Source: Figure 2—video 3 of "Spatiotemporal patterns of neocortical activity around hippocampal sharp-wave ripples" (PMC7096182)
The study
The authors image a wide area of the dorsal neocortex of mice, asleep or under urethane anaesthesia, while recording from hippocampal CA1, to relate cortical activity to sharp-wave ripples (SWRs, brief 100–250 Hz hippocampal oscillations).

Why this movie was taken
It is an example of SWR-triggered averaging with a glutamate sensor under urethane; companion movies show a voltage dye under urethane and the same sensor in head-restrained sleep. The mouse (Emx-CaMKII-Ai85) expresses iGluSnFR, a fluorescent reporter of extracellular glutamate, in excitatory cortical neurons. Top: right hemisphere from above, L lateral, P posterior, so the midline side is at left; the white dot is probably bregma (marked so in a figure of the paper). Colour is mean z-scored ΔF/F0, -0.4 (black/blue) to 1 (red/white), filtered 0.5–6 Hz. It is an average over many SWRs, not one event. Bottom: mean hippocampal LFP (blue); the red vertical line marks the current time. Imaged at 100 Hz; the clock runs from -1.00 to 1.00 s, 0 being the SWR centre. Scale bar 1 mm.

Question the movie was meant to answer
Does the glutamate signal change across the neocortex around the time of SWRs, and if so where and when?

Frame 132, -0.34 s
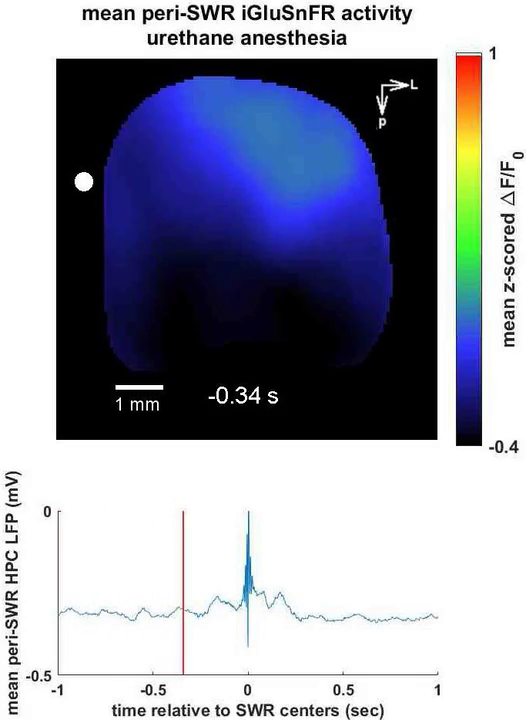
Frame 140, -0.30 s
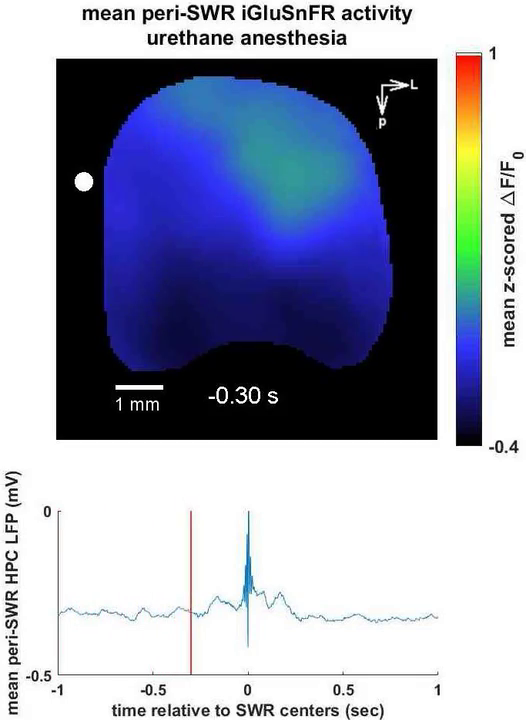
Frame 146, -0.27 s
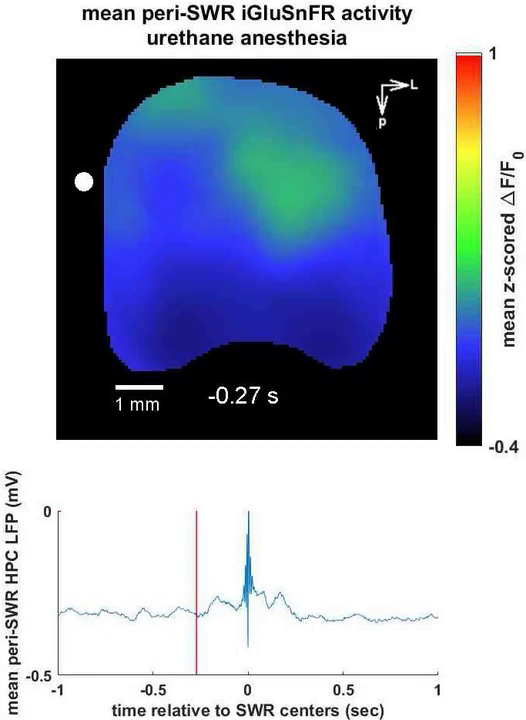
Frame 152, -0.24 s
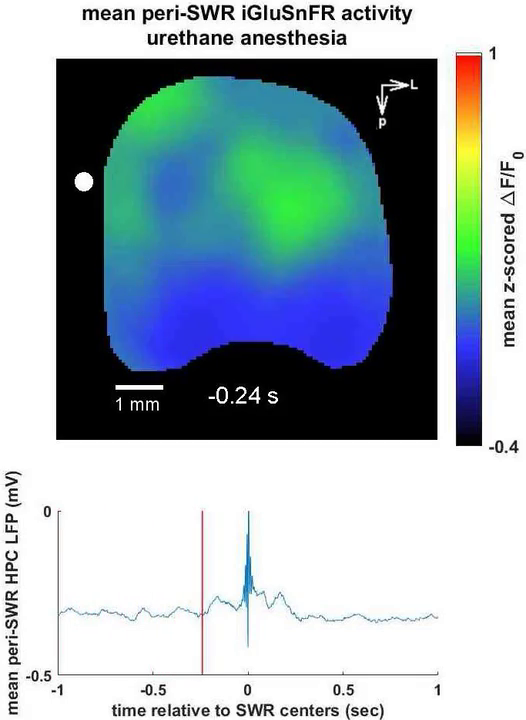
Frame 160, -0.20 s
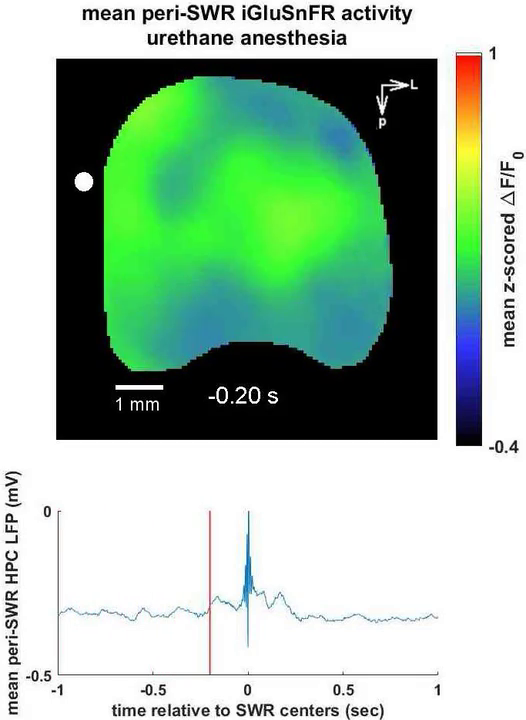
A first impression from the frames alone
Peak and following trough drift along the same lateral corridor to the same spot, at similar slow speeds. Seen in frames: the lateral maximum shifts posteriorly from about -0.32 s to -0.09 s by roughly 2 mm and settles on the barrel-field end of the arch. After the ripple, the local minimum takes nearly the same path from about 0.24 to 0.43 s and lands on the same spot. By eye both move at very roughly 10 mm/s. Notes 6 and 7 set a travelling front aside early in the rise, but the whole sequence shows a repeated displacement in both polarities. Inference: up-state onset and offset may follow one preferred route, so ripples would coincide with the arrival of a slow cortical phase gradient at the barrel/parietal end. Two static networks with different timing could mimic this in an average.

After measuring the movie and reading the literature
Cortical glutamate peak and dip shift backwards alike
In one average over many hippocampal ripples from one anaesthetised mouse, the front of the sensory cortex rises, peaks, falls and dips 0.1-0.2 s before the area 3-4 mm behind it, so the brightest and then the darkest spot both shift backwards, most likely as two halves of one slow cortical cycle rather than two separate passages.

The movie averages cortical glutamate over many hippocampal ripples in one mouse under urethane. The reader saw the lateral bright spot slide backwards before the ripple and the following dark spot take the same route to the same end. Whether single events travel could not be tested: no single-event glutamate data, ripple-free cycles or further mice are available. The partial substitute, a spontaneous voltage movie, showed no preferred order.

The first slide is real. Once colours are turned back into numbers, the lateral maximum moves about 2.75 mm straight posterior between -0.36 and -0.10 s, smoothly, at 10 mm/s. The second is only partly a slide. The minimum waits at the anterior edge, jumps 2.1 mm in two samples near 0.29 s, then glides about 1 mm at 13 mm/s. It ends about 0.3 mm from the bright spot's end, but the display floor clips it there.

Timing at each place is clearer than following the spot. Anterolateral cortex half-rises, peaks, half-falls and bottoms out 0.12-0.19 s before cortex 3-4 mm behind it, in one direction, at 15-27 mm/s. The fifth phase, the dip before the ripple, has no gradient. Peak-to-trough interval is nearly constant, 0.415 s with SD 0.026. The dark passage is thus largely the same latency map half a cycle later, not a second independent use of a route. The common end is where the oscillation is largest (inference).

The average cannot separate a wave from fixed areas. Two stationary areas explain 98.9% of lateral variance but predict a jump where the rise glides; three stationary components reproduce the rise within 0.2 mm.

The full pattern repeats in 0 of 4 other movies. Two urethane voltage averages, probably one animal, show a rough backward displacement in the rise, with jumps and no clean anterior-first latency map. The sleep average from the same mouse has a jump instead. In the spontaneous movie the anterior area led in 53% of 40 peaks and 48% of 42 troughs; a 0.12 s control shift was recovered.

The paper prints a montage matching this recording and plots the forelimb trace, without describing the drift in the passages read. It reports medial-to-lateral order, leaving the anterolateral area out of the timing map. Several figures remain unopened. Slow waves that begin in somatosensory cortex and run backwards are known in anaesthetised mice. What remains is modest: in one mouse, an area excluded from the published map leads lateral cortex at rise and fall.

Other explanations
1) Stationary areas with different timing (about 0.4; overlaps with the best explanation). For: two end-member traces explain 98.9% of lateral variance; peak times along the line fall near two plateaus (-0.17 to -0.13 s anterior, -0.04 to -0.01 s posterior) with a transition of about 0.5 mm. Against two areas: the model predicts a jump between -0.28 and -0.20 s where the pixels glide, and leaves structured residuals up to 0.14 z mid-corridor. Two free SVD modes still miss the path by 1-1.4 mm early in the rise and by 2 mm at 0.24-0.28 s. For three areas: three fixed modes (99.97%) reproduce the rise within 0.2 mm and the trough within 0.6 mm at the four times inside the fit window. A chain of three stationary areas cannot be told from a travelling front here.

2) A travelling front on single events (about 0.3). For: graded latencies, same direction in four phases. Against: no gradient in the pre-ripple trough; spontaneous movie lag only 0.015 s at r 0.25, anterior leading in 53% of 40 peaks and 48% of 42 troughs, while a 0.12 s control shift was recovered. That test is limited: 20 Hz, other indicator and probably another animal, not ripple-locked, 12% of pixels clipped.

3) Display or filter effect (about 0.1 as sole cause). Clipping affects only the deepest trough. The stated 0.5 Hz high-pass can deepen an undershoot after the peak and copy the peak's latency map into the trough; it would not by itself create the gradient in the rise (inference, not tested).

4) Mixture over ripples of events starting in different places (about 0.3, compatible with the others). The three single ripples shown in the paper differ widely.

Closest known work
Nearest, opened: PMC8055070, voltage imaging in anaesthetised mice, 0.5-4 Hz. Same: sources sit preferentially in primary somatosensory cortex, and most waves run rostral to caudal. Differs: no ripples, single-event phase fields, a different sensor. Left as new: only that the lead is seen in a ripple-triggered glutamate average, at both rise and fall, in one mouse.

PMC5401891 (opened): voltage-indicator slow waves under barbiturate form motifs including somatosensory-to-visual and somatosensory-to-retrosplenial; the first is more common in deep anaesthesia. Same: direction, and fits an effect present under anaesthesia and missing in sleep. Differs: no ripples; offsets not found in the passages read.

PMC7096182 (opened; source): same data; medial-to-lateral order reported, anterolateral area excluded from the timing map.

PMC3704866 (title and opening only): cortical origin of up-state onsets and offsets in rat; not mesoscale.

PMC9876570 (title and opening only): the same approach in awake mice.

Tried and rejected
Amplitude-normalised maps: the max/min track stays anterolateral until late and does not drift along the corridor, so the visible drift combines timing with amplitude. Two-trace fit and rank 1-3 SVD; the last trough time tested (0.36 s) gave the same 0.66 mm error at every rank, which suggests it fell outside the fit window, so it is ignored. Automatic latency maps in the voltage and sleep movies show artefact plateaus where the anterior signal does not rise or is clipped; they neither support nor cleanly test an anterior lead. Speeds were not compared across movies: the scale bar makes the sleep field about 10 mm wide and the main field 5.9 mm although the paper says it is the same mouse, so at least one bar is wrong and absolute speeds are uncertain. Literature searches gave no ripple-locked anterolateral wave, which is weak evidence of absence.

